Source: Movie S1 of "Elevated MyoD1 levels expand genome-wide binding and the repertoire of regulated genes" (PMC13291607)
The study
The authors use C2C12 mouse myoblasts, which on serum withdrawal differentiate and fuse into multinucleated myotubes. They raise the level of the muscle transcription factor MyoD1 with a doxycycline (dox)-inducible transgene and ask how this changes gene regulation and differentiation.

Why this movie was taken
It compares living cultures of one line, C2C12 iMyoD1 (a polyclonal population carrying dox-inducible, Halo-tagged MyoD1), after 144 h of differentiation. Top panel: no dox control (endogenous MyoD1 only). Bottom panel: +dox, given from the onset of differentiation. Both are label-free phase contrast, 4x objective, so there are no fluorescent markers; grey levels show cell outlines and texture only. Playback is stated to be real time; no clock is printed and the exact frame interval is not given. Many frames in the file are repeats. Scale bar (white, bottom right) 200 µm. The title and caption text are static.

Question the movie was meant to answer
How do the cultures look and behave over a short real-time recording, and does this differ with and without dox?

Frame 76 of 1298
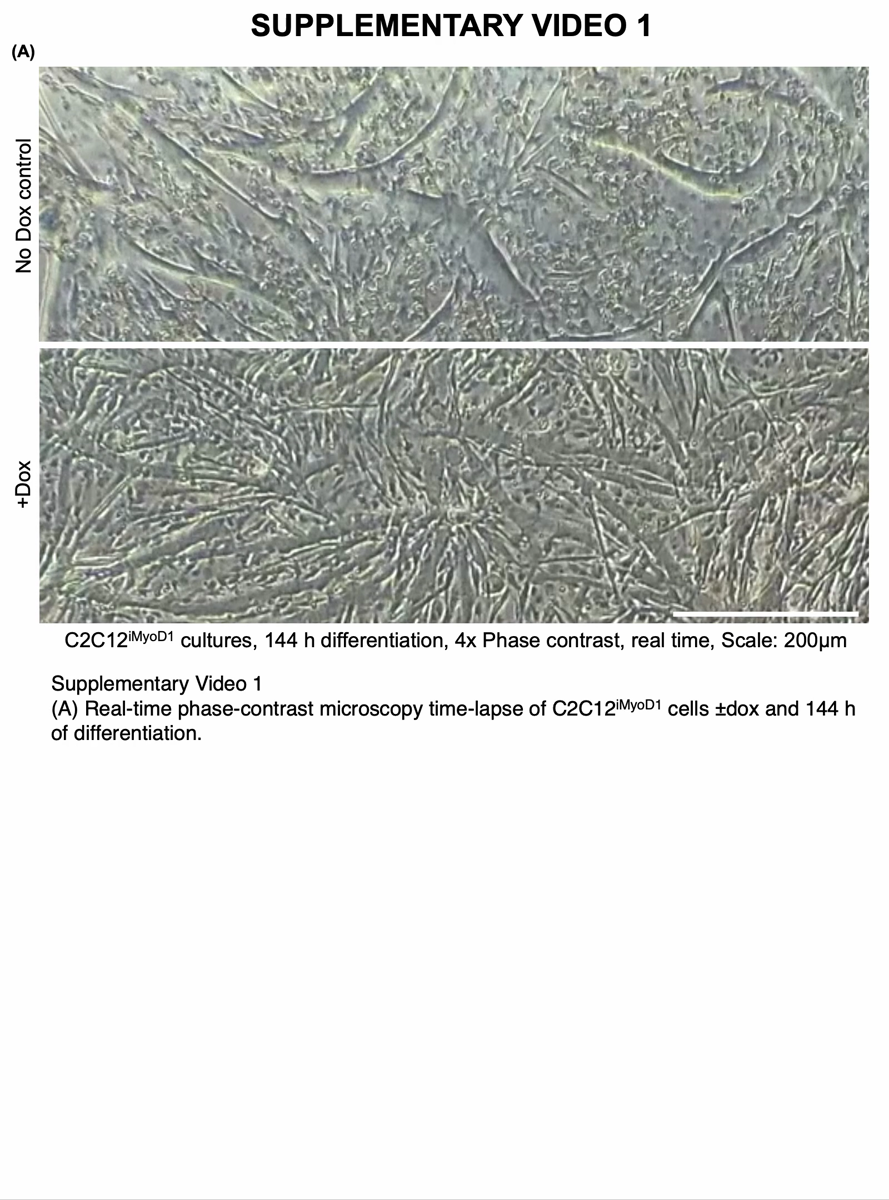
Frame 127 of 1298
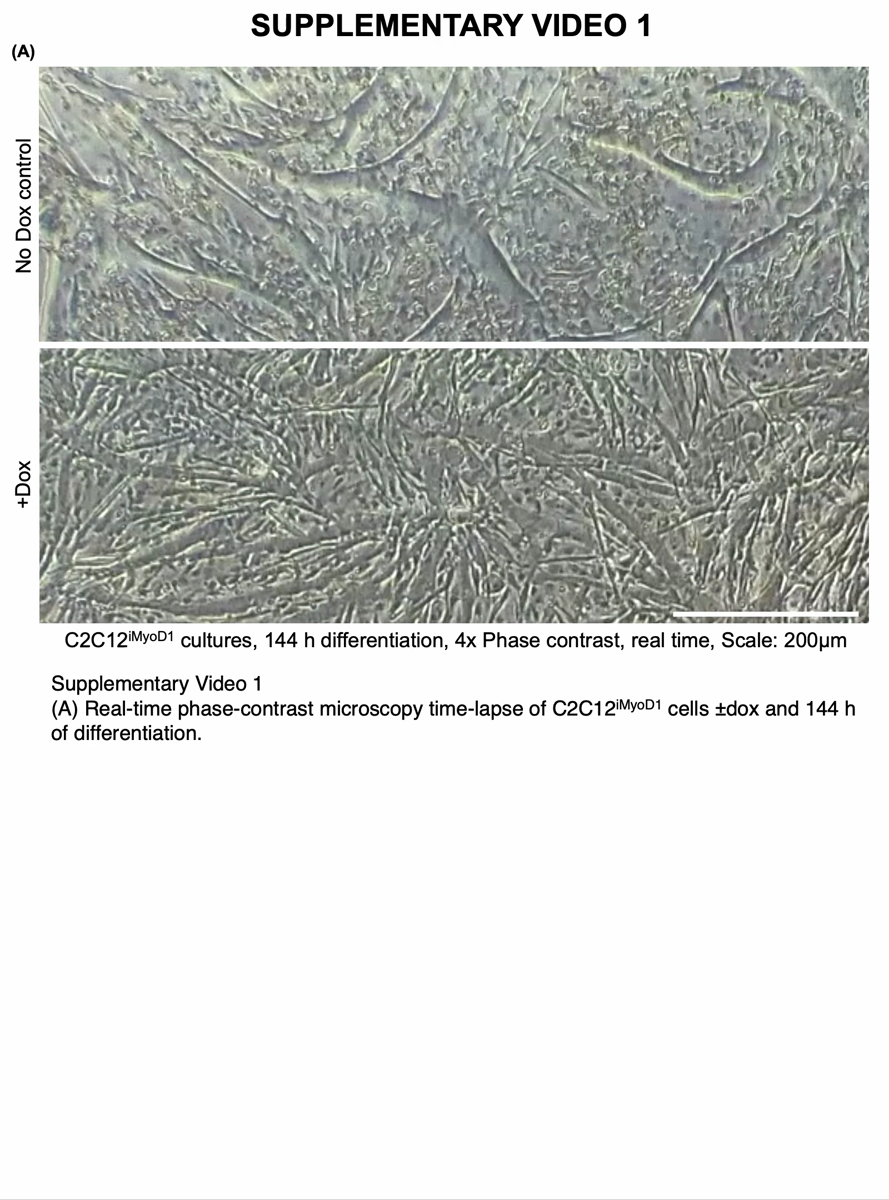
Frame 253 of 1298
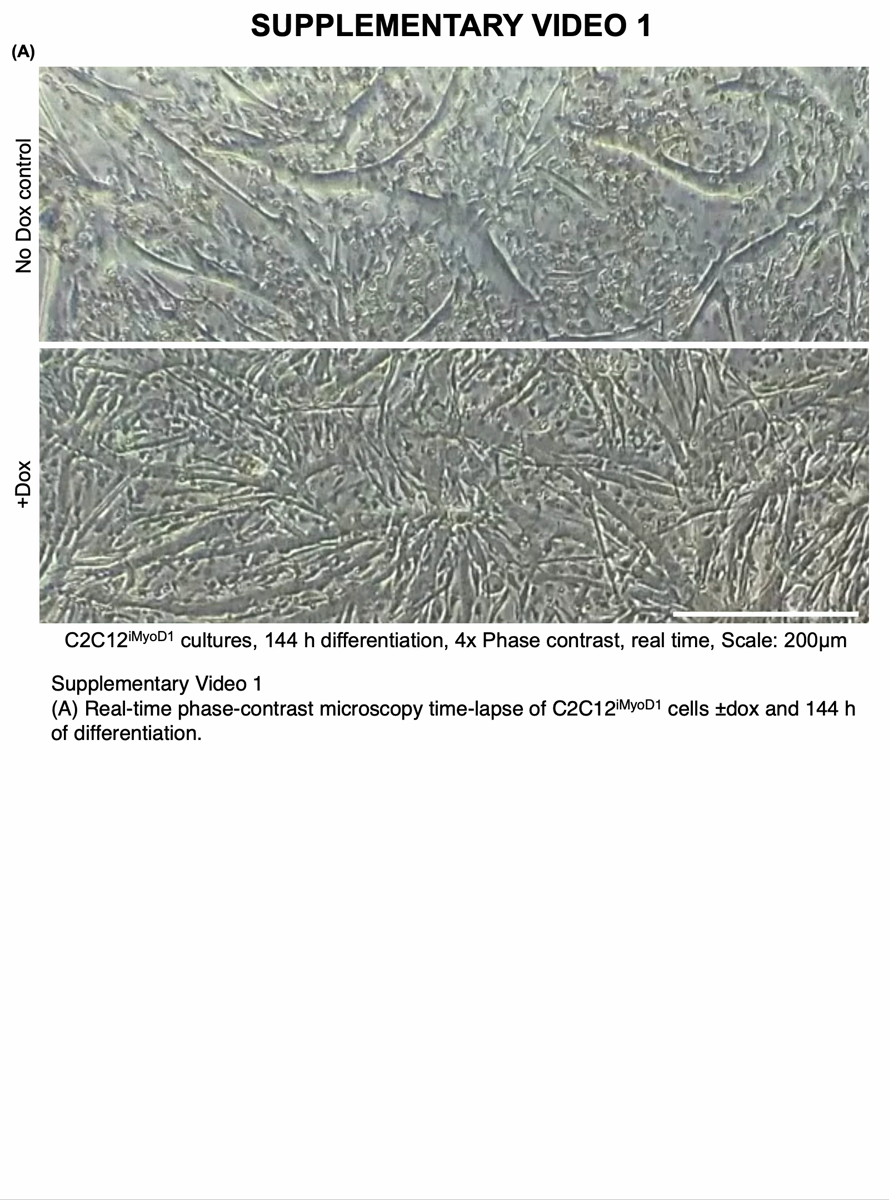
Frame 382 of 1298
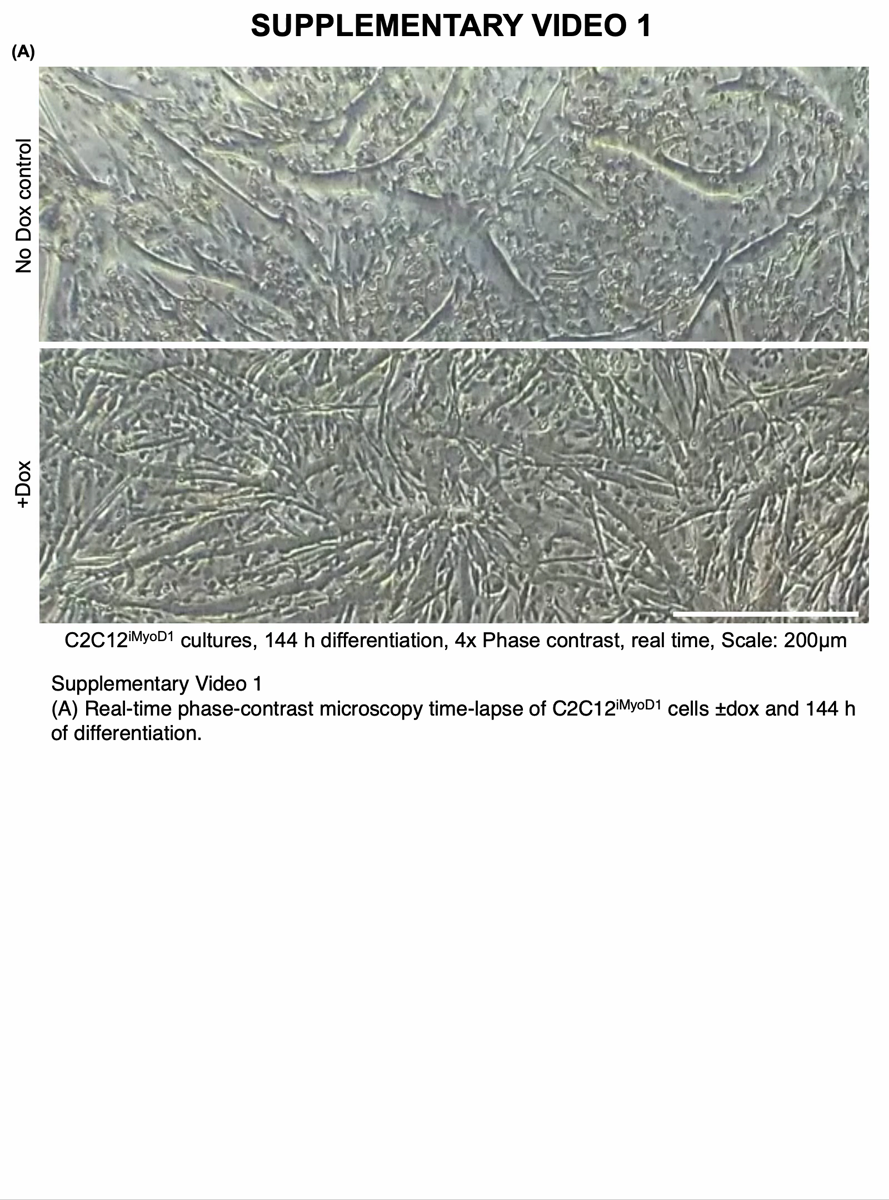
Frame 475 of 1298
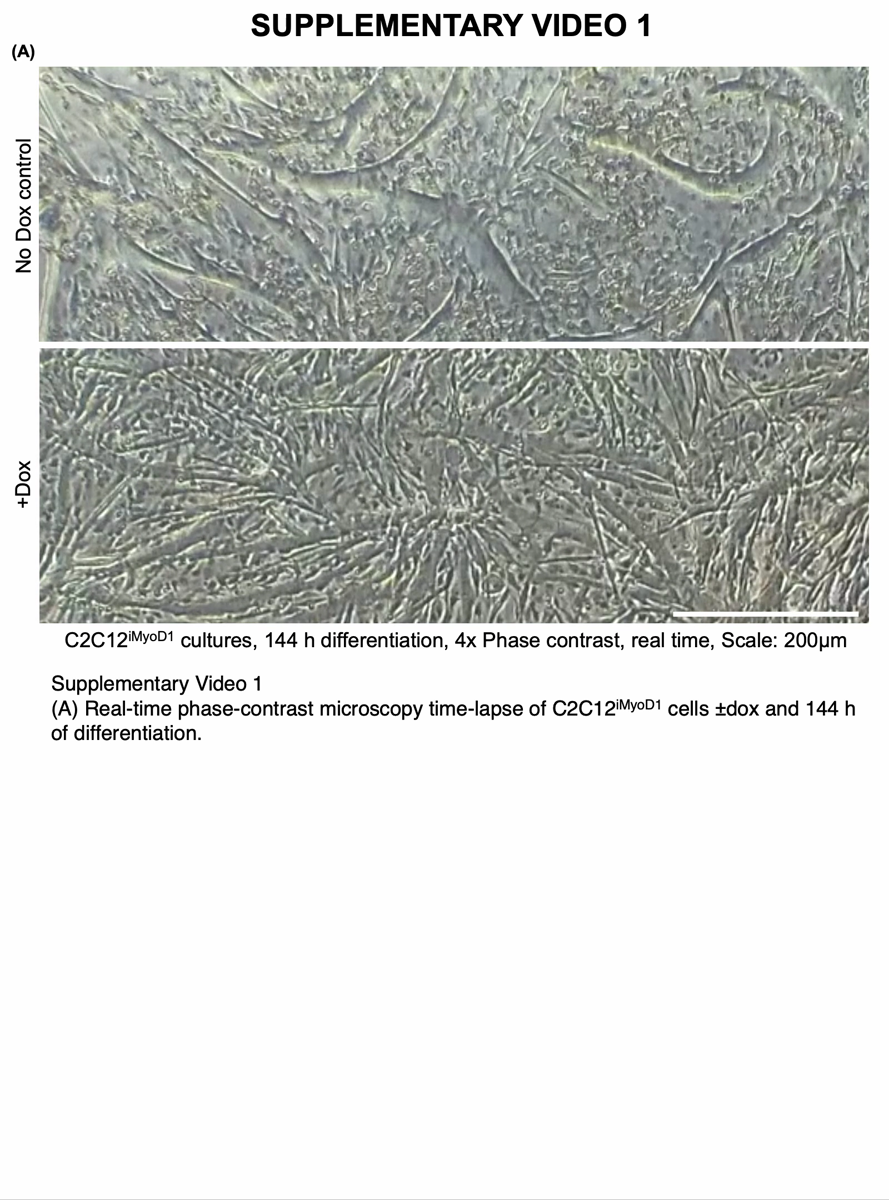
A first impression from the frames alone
Beat times look irregular but stay locked to a steady underlying rhythm: long gaps are followed by short ones. The notes call the rhythm irregular. Their listed starts from frame 34 to 1177 give 37 beats and a mean spacing of about 32 frames. Single gaps vary from 12 to 48 frames, but departures compensate: 42 then 21, 48 then 12, 45 then 21. The beats stay within about 15 frames of an evenly spaced series, whereas a source that restarted its timer at each beat should drift further over this many beats. Lag-one correlation of the gaps, worked out from the notes' list, is about -0.7. Inference: a fairly regular pacemaker, perhaps out of view, may drive the field through a variable delay, or each cell's recovery may compensate for an early beat. Errors in judging starts also produce negative correlation, and new images seem to arrive only about every third frame, so part of it may be measurement.

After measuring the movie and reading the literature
Twitching muscle sheet keeps near a steady beat
In one movie of twitching lab-grown mouse muscle, long and short gaps between twitches partly cancel so that the twitches stay near a steady beat, and much of this arises because strong and weak twitches alternate, the strong ones starting slightly early and lasting longer.

First, the limits. Compensating gaps with bounded drift appear in 2 of 6 beating fields, and strong/weak alternation in 1 of 6. No pacemaker was located; that needs calcium or voltage imaging.

The doxycycline-treated myotube sheet twitches across the field, whereas the untreated panel shows no comparable motion (first displacement component 76% versus 3% of variance). Does its uneven beat hide a steady one? Within this field, partly.

At a threshold low enough to catch weak twitches I count 41 beats, mean gap 31.3 frames, range 18-45. Neighbouring gaps are anticorrelated, -0.50 overall and -0.66 after frame 133, and timing wanders less than in shuffled sequences. Against this, the largest deviation is 28 frames, not 15; thresholds that miss weak beats abolish the effect; the first half alone is not significant; and timing the end of each beat removes it over the whole record, though not after frame 133.

The reader missed the main pattern. Strong and weak twitches alternate through most of the record (amplitude correlation -0.60 at lag one, 0 of 5000 shuffles as extreme). Strong beats begin about five frames early, last longer, and end level with weak ones, so gaps are long after strong beats (35) and short after weak ones (26). Alternation plus about three frames of timing error is enough to explain the whole record. After frame 133, a cut chosen after seeing the trace, some locking remains beyond alternation (p 0.006).

Video encoding was a worry: keyframes fall about every four beats at similar phase. But the 31 beats away from keyframes keep the same period, and neither the untreated panel nor a still patch of the treated panel has a comparable line.

In the second movie, Cdh15 is tightly locked without alternation, though its gaps vary so little that sampling error may contribute. Cadm4, Cdh23, Itga3 and Mcam fail the direct test. Cadm4 beats do fit a 30.5-frame grid with six double gaps, as if beats were skipped.

I favour, narrowly, a fairly regular rhythm with alternation on top, over alternation alone. The cause is untested. Simple cardiac-style recovery is unlikely, since rest before a beat does not predict its size.

The paper plots contraction rates only, in Figs 1H, 4F-G and S8C. Shared spontaneous activity in cultured rat myotubes and alternating strength in cardiac sheets are known; what may be new is their combination in one C2C12 field, after limited searching.

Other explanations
1. Alternation alone, no separate clock (40%): S-to-w gaps 36.2 and w-to-S 26.2 plus 2-3 frames of timing error reproduce whole-record r1 and drift (P 0.22-0.46). Against: falls short from frame 133.
2. Timing error on a restarting timer (10%): 3 frames gives P=0.012 of r1 at or below -0.50, 4 gives 0.058, 5 gives 0.275. Source updates of 3-6 frames suggest 2-3 frames (inference). Cannot produce amplitude alternation.
3. Codec or playback artefact (3%): S1 keyframes fall about every 127 frames, roughly four beats, at similar phase. Against: beats away from keyframes keep period and phase; no-dox and a still +dox patch lack a comparable line; no-dox displacement is equal at beat and other times (0.087 vs 0.089 px). S2 codec steps recur about every 29 frames, where Cadm4 has power 2.4 (15.1 at 30.5) and Cdh15 0.02 (21.6 at 33.9).
4. Cardiac-style recovery, a mechanism under 1: rest before a beat does not predict its size (r=-0.07), and strong beats follow shorter gaps.
5. Two weakly coupled sources (compatible with either leading reading): the right-hand region is weak in many weak beats (319, 568, 763) but large in others (253, 439, 982); unresolved.

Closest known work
Nearest, PMC5095645 (opened at passages): primary rat myotubes contract spontaneously; in most cultures bursts of field potentials occur together across electrodes, read as electrical interconnection. Same: shared spontaneous activity in nerve-free skeletal myotubes. Left as new: compensating twitch intervals and strong/weak alternation in one C2C12 field.
PMC11666346 (opened): isoproterenol induces large/small alternating contractions in human iPS cardiomyocyte sheets, also when beating spontaneously. Same: alternating strength. Differs: cardiac, drug-induced, described at constant rate.
PMC5684290 (opened): model of coupled cardiomyocytes in which the steadiest cell sets the pace. Cardiac.
PMC9541716 (opened): beat variability and shifting origin in murine cardiomyocyte cultures. Cardiac.
Search results only, not opened: PMC3534077, PMC5760720, PMC6190753, PMC8178324, PMC6403385.

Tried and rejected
Raw-intensity components pick up drift and codec steps, so displacement was used. Higher thresholds abolish the correlation. First duration measure was faulty and replaced. First S2 crops were misaligned, redone by intensity for four panels and by displacement for all five. Pair-preserving shuffle did not separate clock from pairing (p=0.16). A strong-beat-only rhythm fails (CV 0.27) because of six successive strong beats, 847-982. Half-fall timing weakens the compensation. Cadm4: double gaps vary less than single (SD 2.0, n=6, vs 5.9, n=18), but its direct drift test is negative (p 0.7-0.9). Weaker preferred periods in Cdh23 and Itga3 (p 0.004-0.02) come without bounded drift, so are not counted. Keyframe coincidence tested and rejected. Looped last frame dropped.

